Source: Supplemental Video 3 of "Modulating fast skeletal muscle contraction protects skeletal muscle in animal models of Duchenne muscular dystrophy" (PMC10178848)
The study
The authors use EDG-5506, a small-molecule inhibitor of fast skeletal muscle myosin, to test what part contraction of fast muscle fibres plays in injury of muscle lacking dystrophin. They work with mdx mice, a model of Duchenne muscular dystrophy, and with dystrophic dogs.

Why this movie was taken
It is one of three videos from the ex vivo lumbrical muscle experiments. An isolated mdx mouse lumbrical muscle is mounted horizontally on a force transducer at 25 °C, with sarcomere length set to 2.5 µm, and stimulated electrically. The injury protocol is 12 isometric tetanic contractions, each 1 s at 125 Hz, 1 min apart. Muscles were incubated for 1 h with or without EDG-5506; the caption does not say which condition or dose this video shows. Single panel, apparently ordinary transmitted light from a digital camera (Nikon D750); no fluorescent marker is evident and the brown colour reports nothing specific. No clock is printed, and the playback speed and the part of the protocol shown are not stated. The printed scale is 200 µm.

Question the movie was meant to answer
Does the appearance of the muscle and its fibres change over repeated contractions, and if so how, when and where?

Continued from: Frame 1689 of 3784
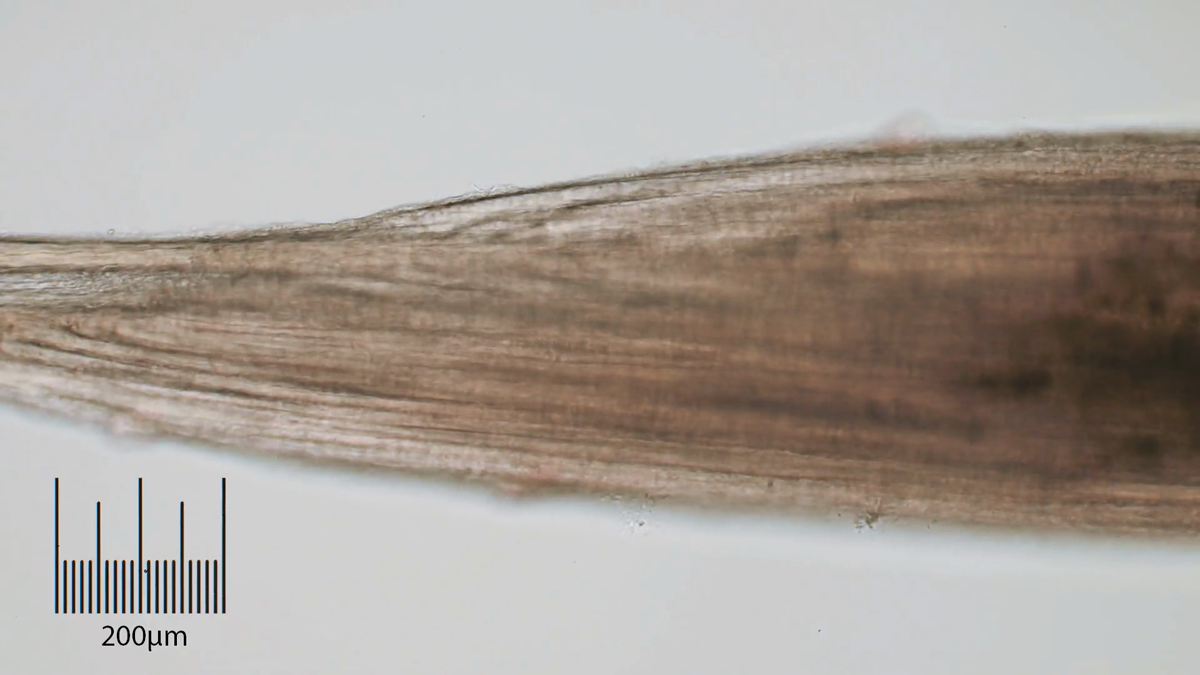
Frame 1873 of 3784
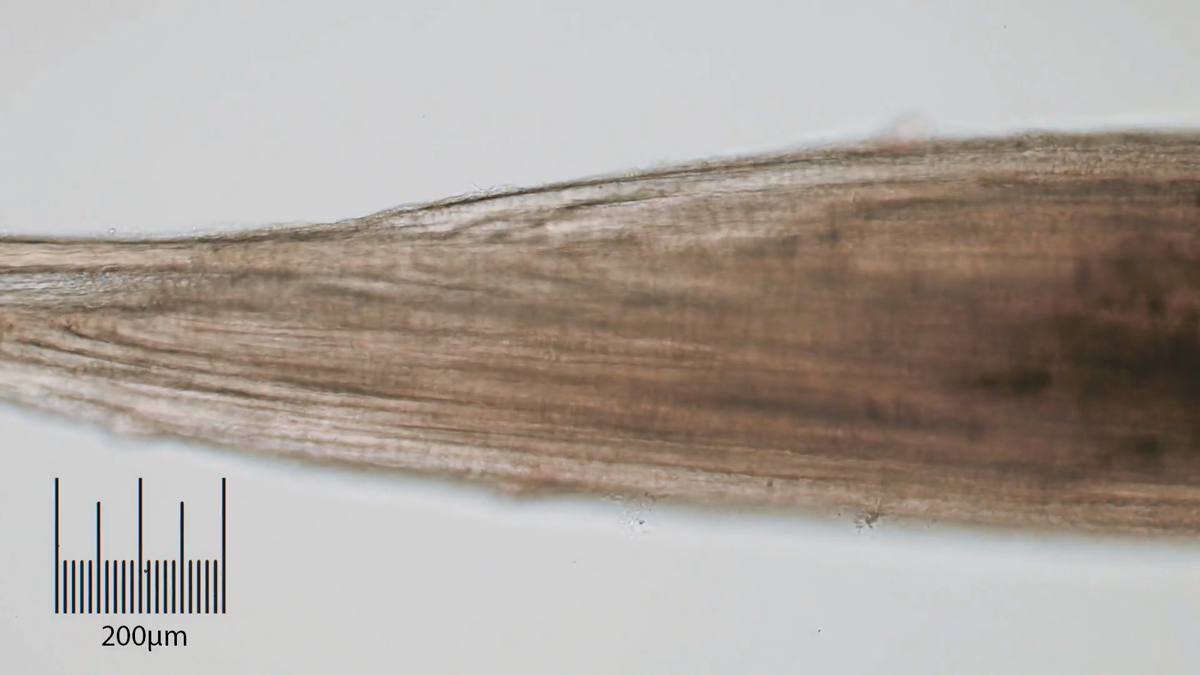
The muscle contracts a tenth time, about 180 frames after the ninth, and is caught while relaxing. At frame 1807 the belly margin opposite the tendon shoulder stands about 6-12 µm out, and it recovers further by frame 1814. The moment falls late in the cycle, so its small size does not mean weak contraction.

The muscle is now about halfway through the movie and its resting form has crept slightly. Since the first contractions the belly has narrowed by nearly 2%, from about 476 to 468 µm, and the dense patches have slid a few micrometres sideways. So small and gradual a change fits repeated pulling resettling the tendon, connective tissue or the roll of the muscle; it is the opposite of a contracture, which would shorten and thicken fibres.

The dense patches keep their edges and the fibres beside them stay continuous. In fibres without dystrophin, injury past a threshold can collapse segments into dense, shortened clots. None is resolved, so most fibres in view have probably not crossed that threshold.

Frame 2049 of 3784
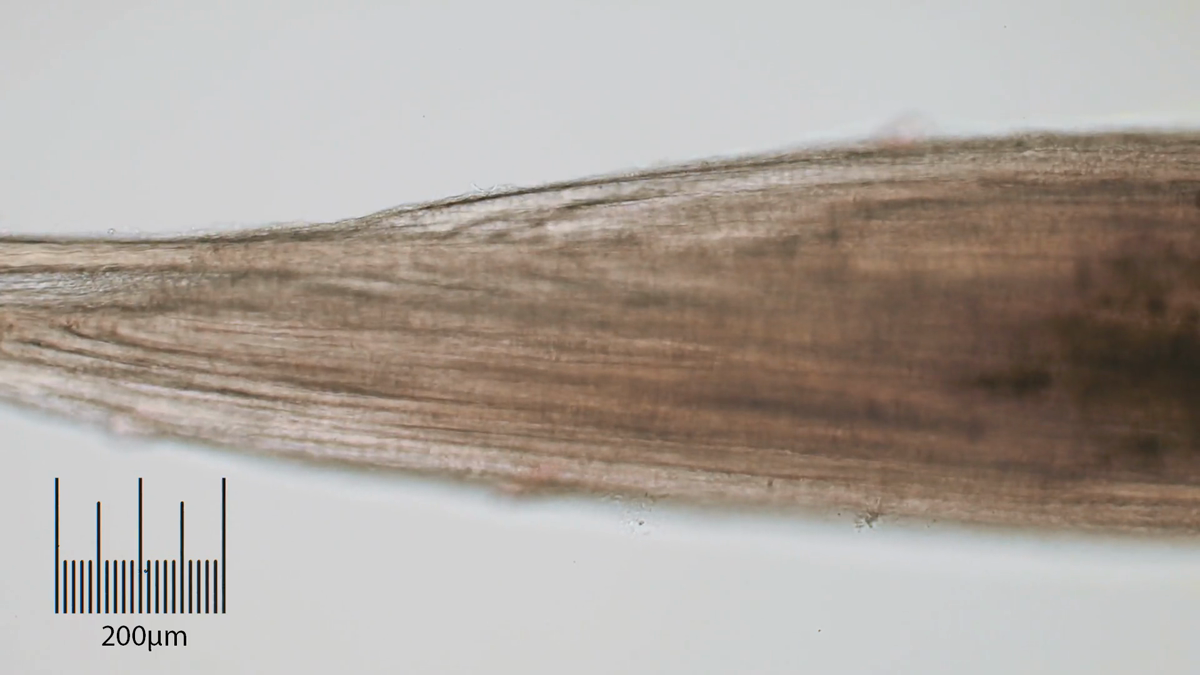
The muscle contracts an eleventh time and relaxes. At frame 1982 the belly margin opposite the tendon shoulder bulges about 16-20 µm, and by frame 1989 only the slow remainder is left, with the belly fibres still slightly shifted. The full bulge after the small one at frame 1807 again fits a steady contraction sampled at different phases.

The size remains close to that at frames 904 and 1443, so enough fibres still activate, load the tendon and relax within the same few frames. An accumulating calcium leak might be expected to slow relaxation as pumps fall behind; no such slowing is apparent.

The fibres regain their resting course, and the dense belly patches keep their edges and spacing. The muscle therefore still activates and relaxes without visible hypercontraction. Retained contraction does not argue against EDG-5506, which can lower force without abolishing it, and membrane leakage remains untested here.

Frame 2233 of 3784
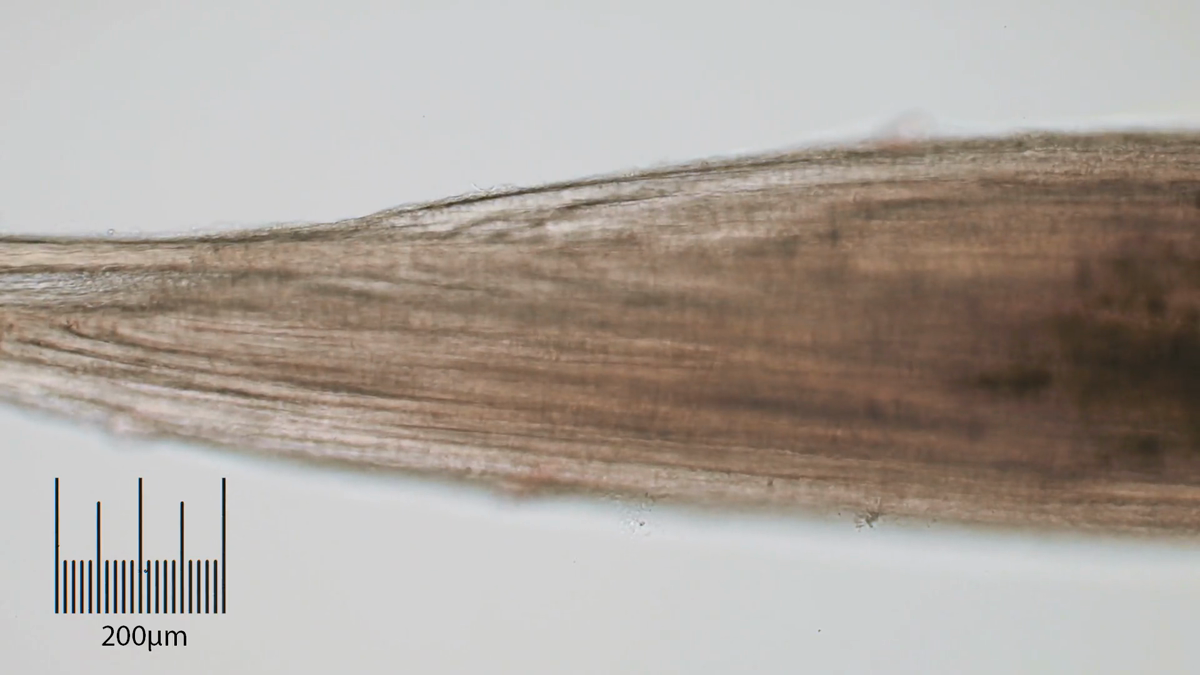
The muscle contracts a twelfth time and relaxes. At frame 2164 the belly margin opposite the tendon shoulder bulges about 16-20 µm and the whole visible end is drawn away from the tendon; by frame 2171 most of this has recovered. The 180-frame schedule has held throughout.

Twelve is the number of tetani in the stated injury protocol, so if the movie began with the first one, the muscle has now received the whole protocol. Its bulge is only slightly smaller than at the second contraction, and its relaxation is not visibly slower, so excitation and calcium reuptake probably still work in most fibres.

The elongated dense patch and the darker belly beside it keep their edges and separation, with no new dense segment along neighbouring fibres. Whatever injury twelve contractions caused has not progressed to visible hypercontraction here, whether because EDG-5506 lowered the stress or because any leaks in untreated fibres remain tolerable.

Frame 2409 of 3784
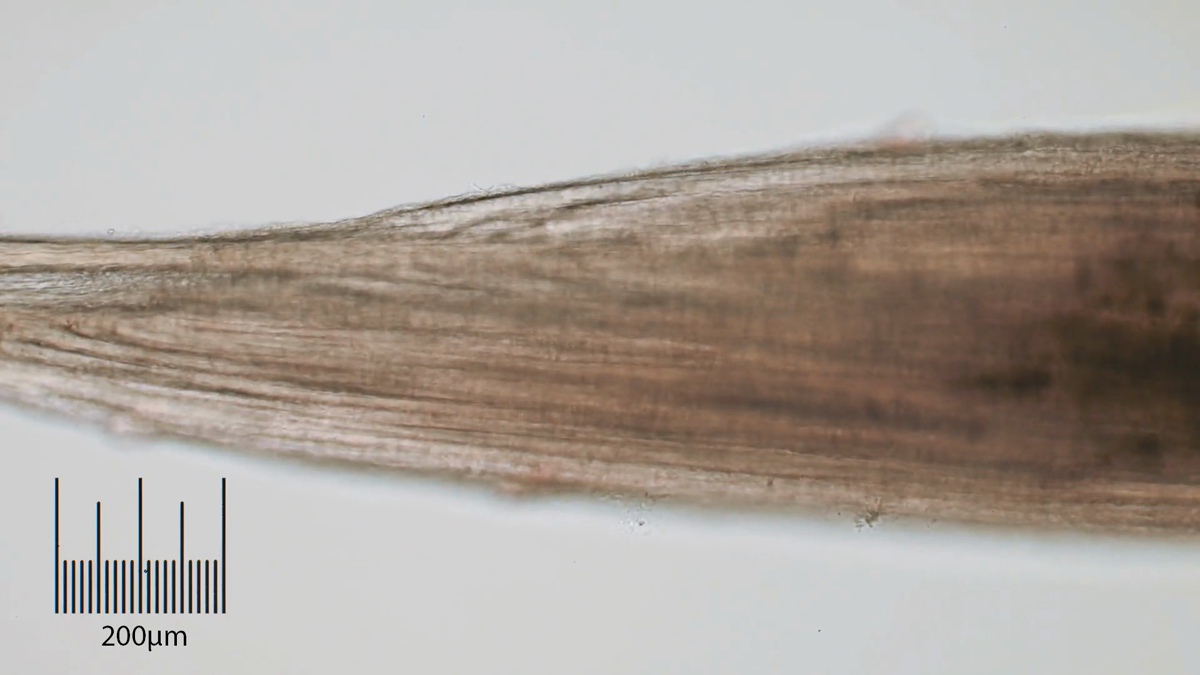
The muscle contracts a thirteenth time and relaxes. At frame 2346 the belly margin opposite the tendon shoulder stands about 9-13 µm out, and most of this is recovered by frame 2353. The timing suggests that relaxation had already begun, so the smaller bulge does not show weakening.

This contraction exceeds the 12 of the stated protocol, so stimulation here continued beyond that number, unless the footage follows a longer version of the test. It keeps the same 180-frame spacing, with no pause that would mark the end of one series and the start of another.

After relaxing, the elongated dense patch keeps its length and its gap from the darker belly, and neighbouring fibres remain continuous. A hypercontracting segment should shorten, thicken and pull on adjoining sarcomeres, and none of this is visible. Most fibres in view probably still control calcium, although neither drug protection nor subresolution membrane leakage can be distinguished here.

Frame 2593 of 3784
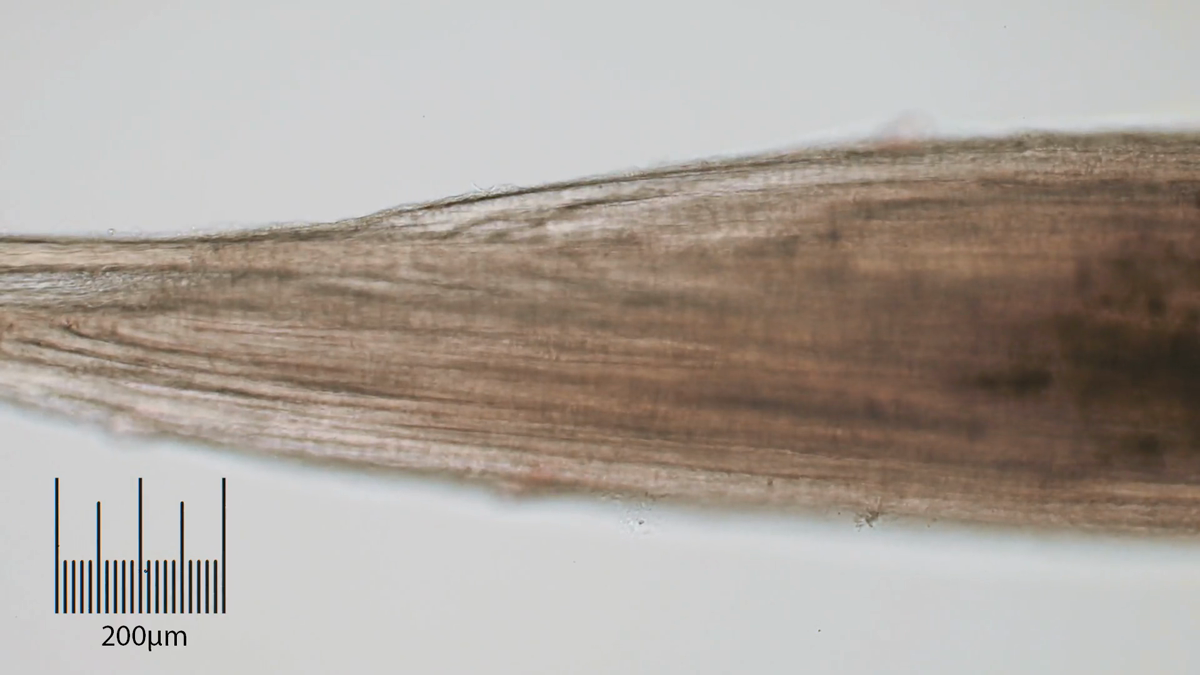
The muscle contracts a fourteenth time, again on the 180-frame schedule, and is caught late in relaxation. At frame 2528 the belly margin opposite the tendon shoulder is only 4-9 µm out and the belly fibres are slightly shifted; by frame 2535 the residue is smaller still. This moment falls at nearly the same phase as the one at frame 1268 and looks much like it, so there is no reason to infer loss of force.

The similarity is informative: the same late stage of relaxation leaves about the same displacement seven contractions apart. Cross-bridge detachment and calcium reuptake have therefore not visibly slowed, as might be expected if leaking membranes were loading the fibres with calcium.

The fibres keep their course, the belly its resting width and the elongated dense patch its edges. Most fibres in view probably remain excitable and calcium-competent, which fits drug protection but does not identify the condition.

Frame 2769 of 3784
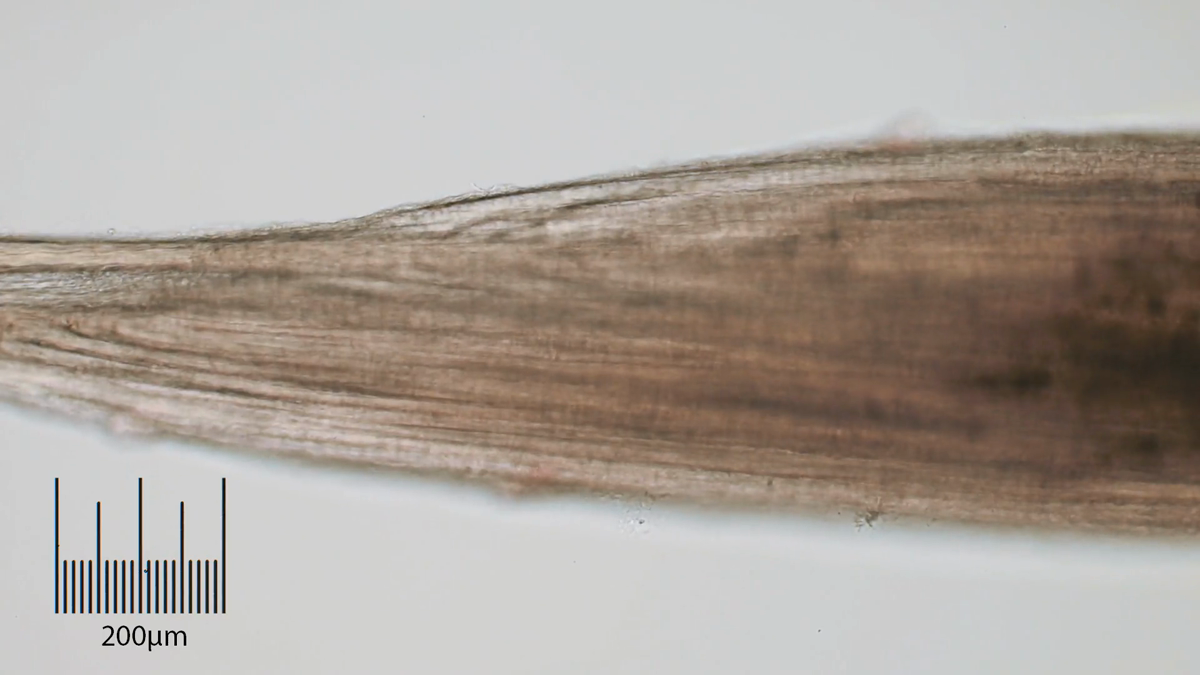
The muscle contracts a fifteenth time and relaxes. At frame 2703 the belly margin opposite the tendon shoulder bulges about 16-20 µm and the visible fibres are drawn away from the tendon, and by frame 2710 only the slow remainder is left. The bulge matches those at frames 1982 and 2164, so the muscle still answers each stimulus almost fully.

This matters because injury in fibres without dystrophin can worsen with every contraction, as calcium entering through damaged membrane weakens some fibres and collapses others. A muscle losing many fibres should bulge less and relax unevenly, yet its outline still moves as one.

The fibres regain their resting course, and the elongated dense patch keeps its edges and its gap from the darker belly. Excitation, cross-bridge pull and calcium reuptake probably still work in many fibres. No hypercontraction is visible, but force loss and membrane leakage remain unmeasured here.

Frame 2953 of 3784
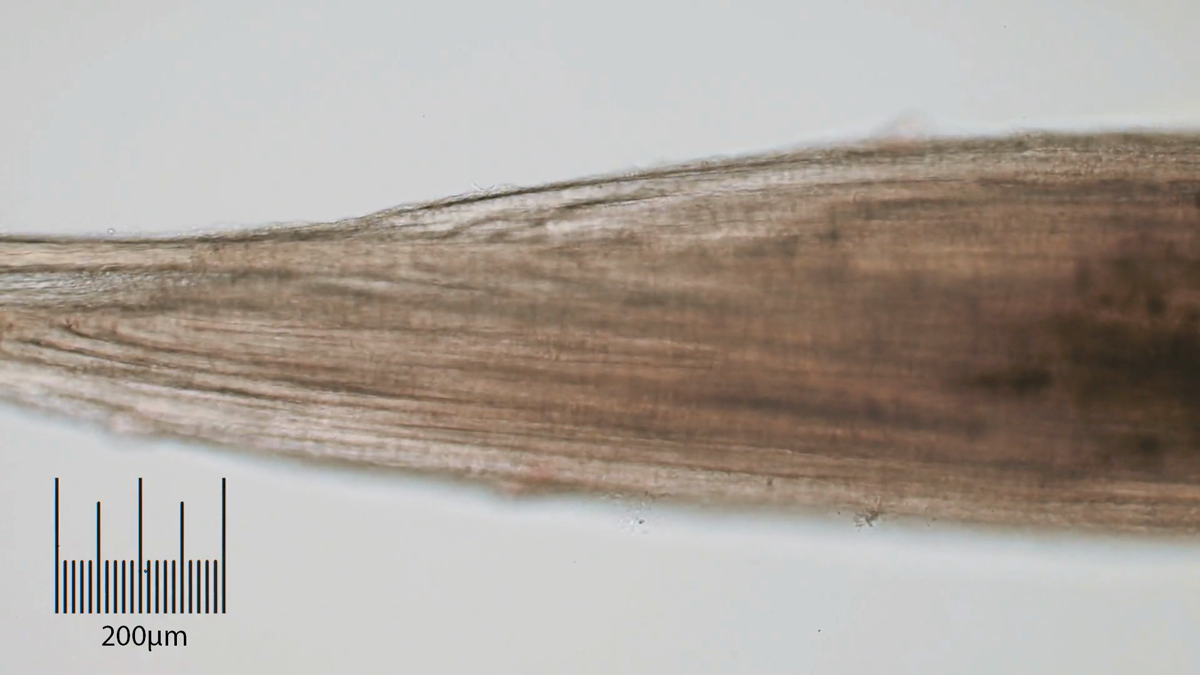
The muscle contracts a sixteenth time and relaxes, still about 180 frames after the previous contraction. At frame 2885 the belly margin opposite the tendon shoulder bulges about 15-17 µm, and most of this is gone by frame 2892. It is probably sampled near the start of relaxation, so the slightly smaller bulge than at frame 2703 need not mean less force.

Between this contraction and the last, the muscle rests without contracture. Its resting creep has almost stopped: the belly width and the dense patches now change by less than a micrometre or so from one cycle to the next, as expected once tendon and connective tissue have settled under repeated pulling.

The elongated dense patch keeps its length and its gap from the darker belly, and neighbouring fibres stay continuous. Most fibres probably still clear calcium and detach their cross-bridges, which fits EDG-5506 protection or untreated fibres whose membrane leaks remain below the threshold for collapse.

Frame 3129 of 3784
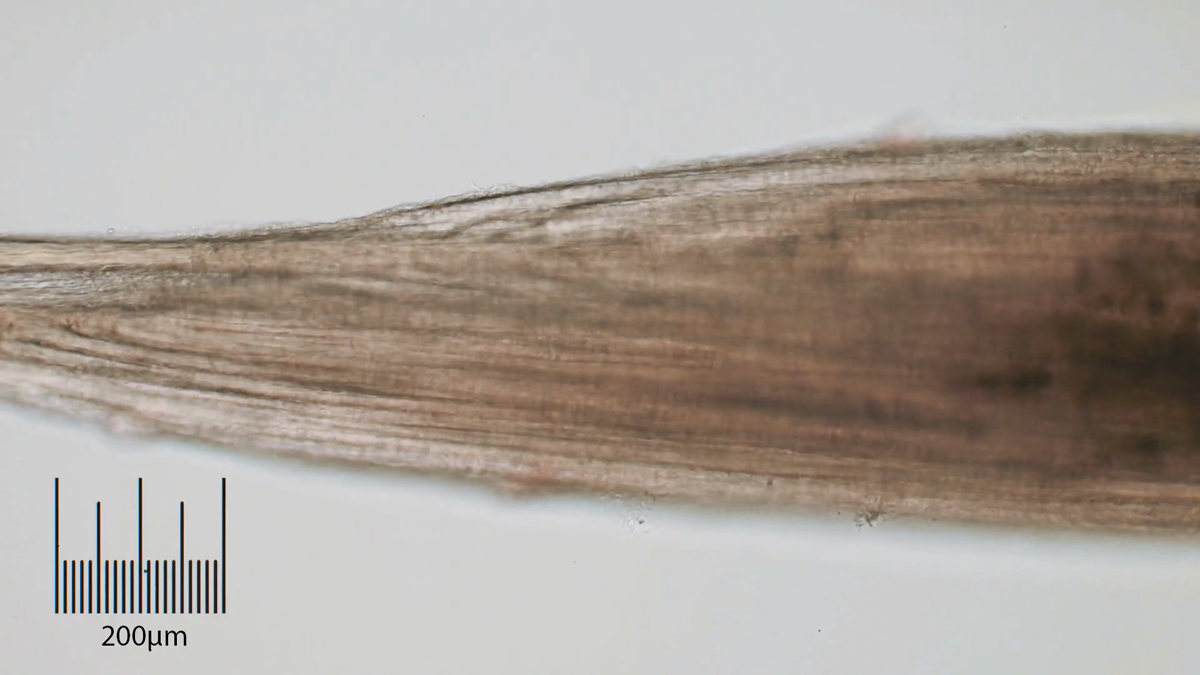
The muscle contracts a seventeenth time and is caught late in relaxation. At frame 3067 the belly margin opposite the tendon shoulder stands 5-10 µm out and the belly fibres are slightly shifted; by frame 3074 about half of this has gone. It keeps the 180-frame schedule, and the small displacement is what earlier contractions showed at this late stage, as at frames 1268 and 2528.

The fibres therefore still release calcium, engage cross-bridges and let go within a few frames. The slow remainder again fades over tens of frames, without leaving the belly thicker or the tendon more stretched.

The elongated dense patch regains its edges and its gap from the darker belly, with no new clot or retracted fibre. Visible hypercontraction is still absent after far more than the stated 12 contractions, but membrane integrity and force remain unknown, so EDG-5506 protection is possible rather than shown.

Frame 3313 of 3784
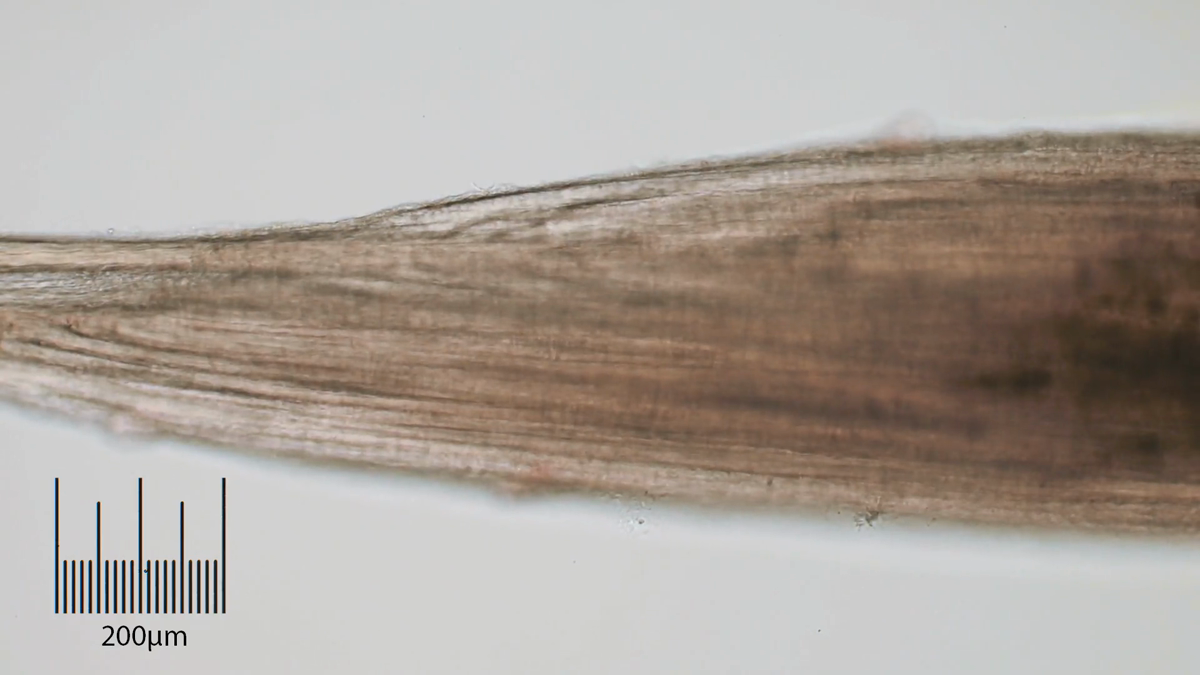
The muscle contracts an eighteenth time, about 180 frames after the seventeenth, and most of the movement is over when it is seen. At frame 3249 the belly margin opposite the tendon shoulder is 4-9 µm out, and by frame 3256 less remains. This is the smallest movement so far, but it also falls latest after the expected stimulus, when cross-bridges should be largely detached, so it gives no sign of failing contraction.

The displaced outline, although slight, marks real tissue movement: the fibres are still recoiling toward the tendon as it shortens back.

The elongated dense patch and neighbouring fibres return unchanged, with no lasting hypercontraction. Injury has therefore not visibly spread, and most fibres probably still keep resting calcium low between tetani. Membrane leakage is not reported by transmitted light, and so EDG-5506 protection remains unresolved.

